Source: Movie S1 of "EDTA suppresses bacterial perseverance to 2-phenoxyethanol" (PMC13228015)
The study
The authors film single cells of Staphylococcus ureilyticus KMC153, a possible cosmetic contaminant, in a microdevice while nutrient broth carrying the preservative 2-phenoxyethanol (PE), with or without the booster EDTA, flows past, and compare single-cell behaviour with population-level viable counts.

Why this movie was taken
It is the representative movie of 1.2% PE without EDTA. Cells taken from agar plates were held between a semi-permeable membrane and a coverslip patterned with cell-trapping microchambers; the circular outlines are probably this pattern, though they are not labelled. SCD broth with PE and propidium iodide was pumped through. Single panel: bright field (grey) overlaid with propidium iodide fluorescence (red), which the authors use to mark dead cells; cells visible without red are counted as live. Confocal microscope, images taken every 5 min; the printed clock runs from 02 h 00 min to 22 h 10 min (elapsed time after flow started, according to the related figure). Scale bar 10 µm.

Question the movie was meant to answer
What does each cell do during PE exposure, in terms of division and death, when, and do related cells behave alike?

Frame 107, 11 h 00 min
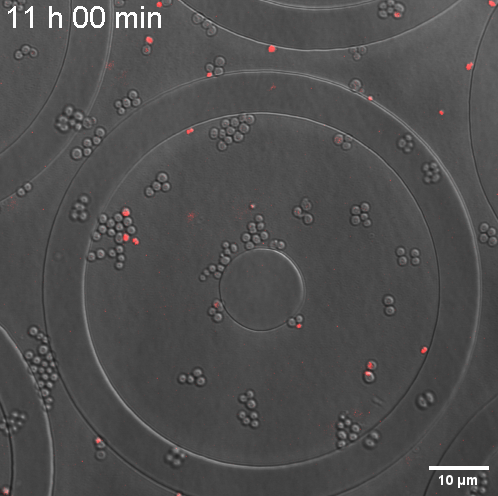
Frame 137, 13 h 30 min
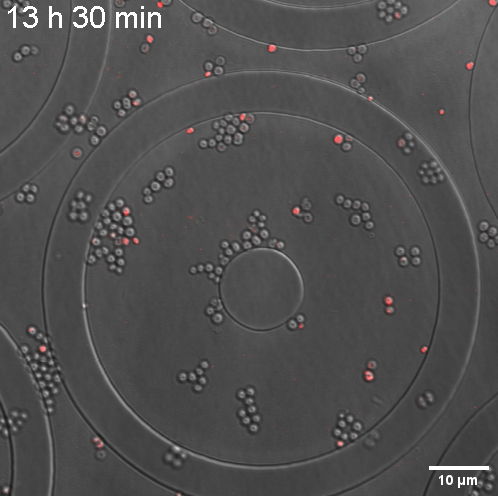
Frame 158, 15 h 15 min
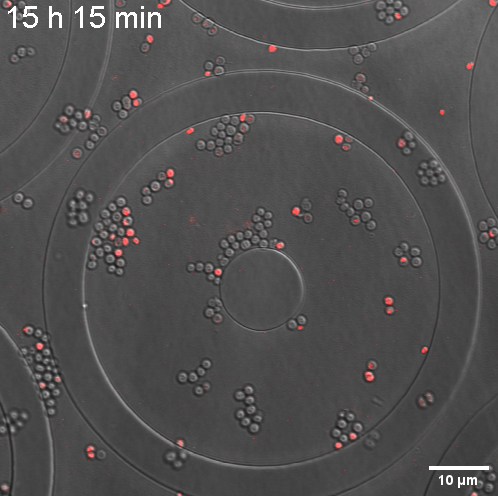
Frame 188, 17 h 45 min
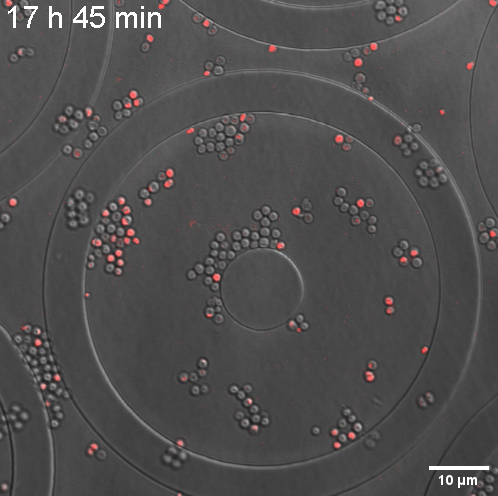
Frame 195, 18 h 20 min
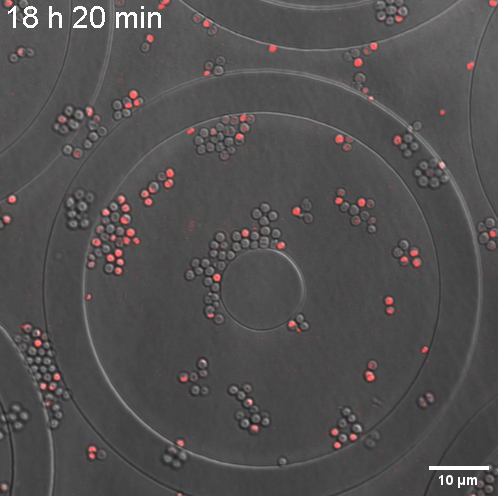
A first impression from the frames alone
Propidium iodide fills only part of a coccus and the unlabelled part can stay dark for hours. Seen: one lower-right coccus is labelled over only part of its body at 08 h 35 min. The middle coccus of the short chain is partly labelled by 17 h 05 min and still looks partly labelled at 22 h 10 min, about five hours later. Cap-like labels also appear in the left microcolony and, at 18 h 40 min, above the central circle. Established: a closed septum divides a staphylococcus into two compartments before the daughters separate. Inference: one compartment may lose its membrane while its joined sister stays sealed, so fates would split before cell separation. Alternatives are a condensed or displaced nucleoid, or two overlapping cocci.

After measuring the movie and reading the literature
One half of a dividing coccus dies first
Under the preservative phenoxyethanol, about 17 of 107 staphylococci that took up a death dye took it up in only part of a round cell; in three the dyed part lay on one side of a visible dividing line and in one it later split off as a separate red cell, so one sister may die before the two separate, but no wall or DNA label was used to prove it.

A staphylococcus completes a cross-wall before its daughters pop apart (PMC6760813), so one round outline can hold two cells. The movie suggests that under 1.2% phenoxyethanol these two sometimes meet different fates while joined. No wall, membrane or DNA label is available, so this cannot be proved here, and my automatic wall-angle test failed.

What is seen: the reader's observation holds. The lower-right coccus gains a propidium iodide cap at 08 h 35 and its other part fills about 2.8 h later. The middle chain coccus is partly labelled from 17 h 00 to the end, 5.2 h. Of 107 bright new label events, 17 begin as part-cell labels by eye, with red areas near 13 pixels against 29 in cells that fill whole. Seven of the 17 are still partial at the end, three label the second part later as a separate step, and one splits.

Does a cross-wall set the boundary? Of eight cap cells enlarged just before labelling, three show a dividing line with red on one side; four show no clear line; one, the reader's chain coccus, shows a line that does not clearly fit. The best case is a coccus beside the central circle: half turns red at 15 h 50, the outline begins to lengthen at 18 h 20, and a dividing edge is seen by 18 h 45, leaving a red and an unlabelled coccus.

What speaks against it: red areas grow in most caps, and six of the 17 fill gradually or unclearly, as a slowly stained or condensed nucleoid could. Label onset is the largest bright-field change in 6 of 17 cap cells, more than chance, but also in 12 of 21 whole-filling cells, so it marks membrane loss and not half death. The dark part is shown only to exclude dye. I therefore hold the explanation firmly for four cells and only moderately for the group.

The EDTA movie has too few labels to test this. The source paper does not mention half-labelled cells in the passages I read, yet Fig. S4 draws about 18 daughters dead from the branch point and Fig. 4A draws one. The outcome is thus plotted without comment; the link to these caps is inference. Separate compartments after septum closure are expected biology.

What remains is a modest point: scoring birth by popping can make some daughters dead before birth, shown through separation in one cell here. A septum label with a permeant DNA stain and z-stacks would settle it.

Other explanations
- Condensed or displaced nucleoid, or slow dye filling of one dead compartment: fits growing caps (60, 71, 75, 85, 92, 46), 6 of 17. Does not predict a red/unlabelled pair (74) or separate second filling (17, 44, 122). About 0.25 across the 17.
- Two overlapping or already separated cocci: true of tracks 68 and 148, both excluded. For the 17, caps mostly arise within one round outline. About 0.1.
- Dead debris or extracellular DNA on a live coccus: PI can stain adherent staphylococci that are not dead (PMC6482146, abstract). The same-frame bright-field change in 9 of 17 argues against it. About 0.07.
- Focus, tilt or channel misregistration: caps face different ways and neighbours fill whole. About 0.03.

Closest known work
Nearest: PMC13228015 (source, opened): plots daughters dead at the branch point. What is left as new is the one-sided label inside an unseparated coccus and its lasting for hours.
- PMC6760813 (passages opened): S. aureus forms two hemispherical daughters; clpX cells lyse while splitting at incomplete septa. Same: death tied to division. Differs: undivided cytoplasm, whole cell lyses.
- PMC7283504 (passages opened): nisin damages the septal membrane and seems to impair daughter splitting in S. aureus. Differs: no time-lapse sister asymmetry in the passages read.
- PMC6482146 (abstract only): PI can overstate death of adherent S. epidermidis.
- PMC4999543 (abstract only): millisecond mechanical daughter separation.
Peptide work on septating rods permeabilised one side first is recalled from memory; one search did not find it. Eight searches of titles and abstracts found no report of half-cell PI labelling in a coccus.

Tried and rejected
- Automatic septum-line versus cap-axis angle: failed; the circle fit landed off-cell and the angles contradict the visible lines.
- Bright-field step as a sign specific to half death: rejected, whole-filling cells show it too, 12 of 21.
- Track 86, the reader's main example, as proof of a septal boundary: not accepted; its line does not clearly match its cap.
- Tracks 68 and 148: rejected, already two-lobed or separate when labelled.
- Channel shift and refocus: rejected as general causes.
- Movie S2 as a negative control: rejected, too few and weak events.
- Delayed popping: not tested.

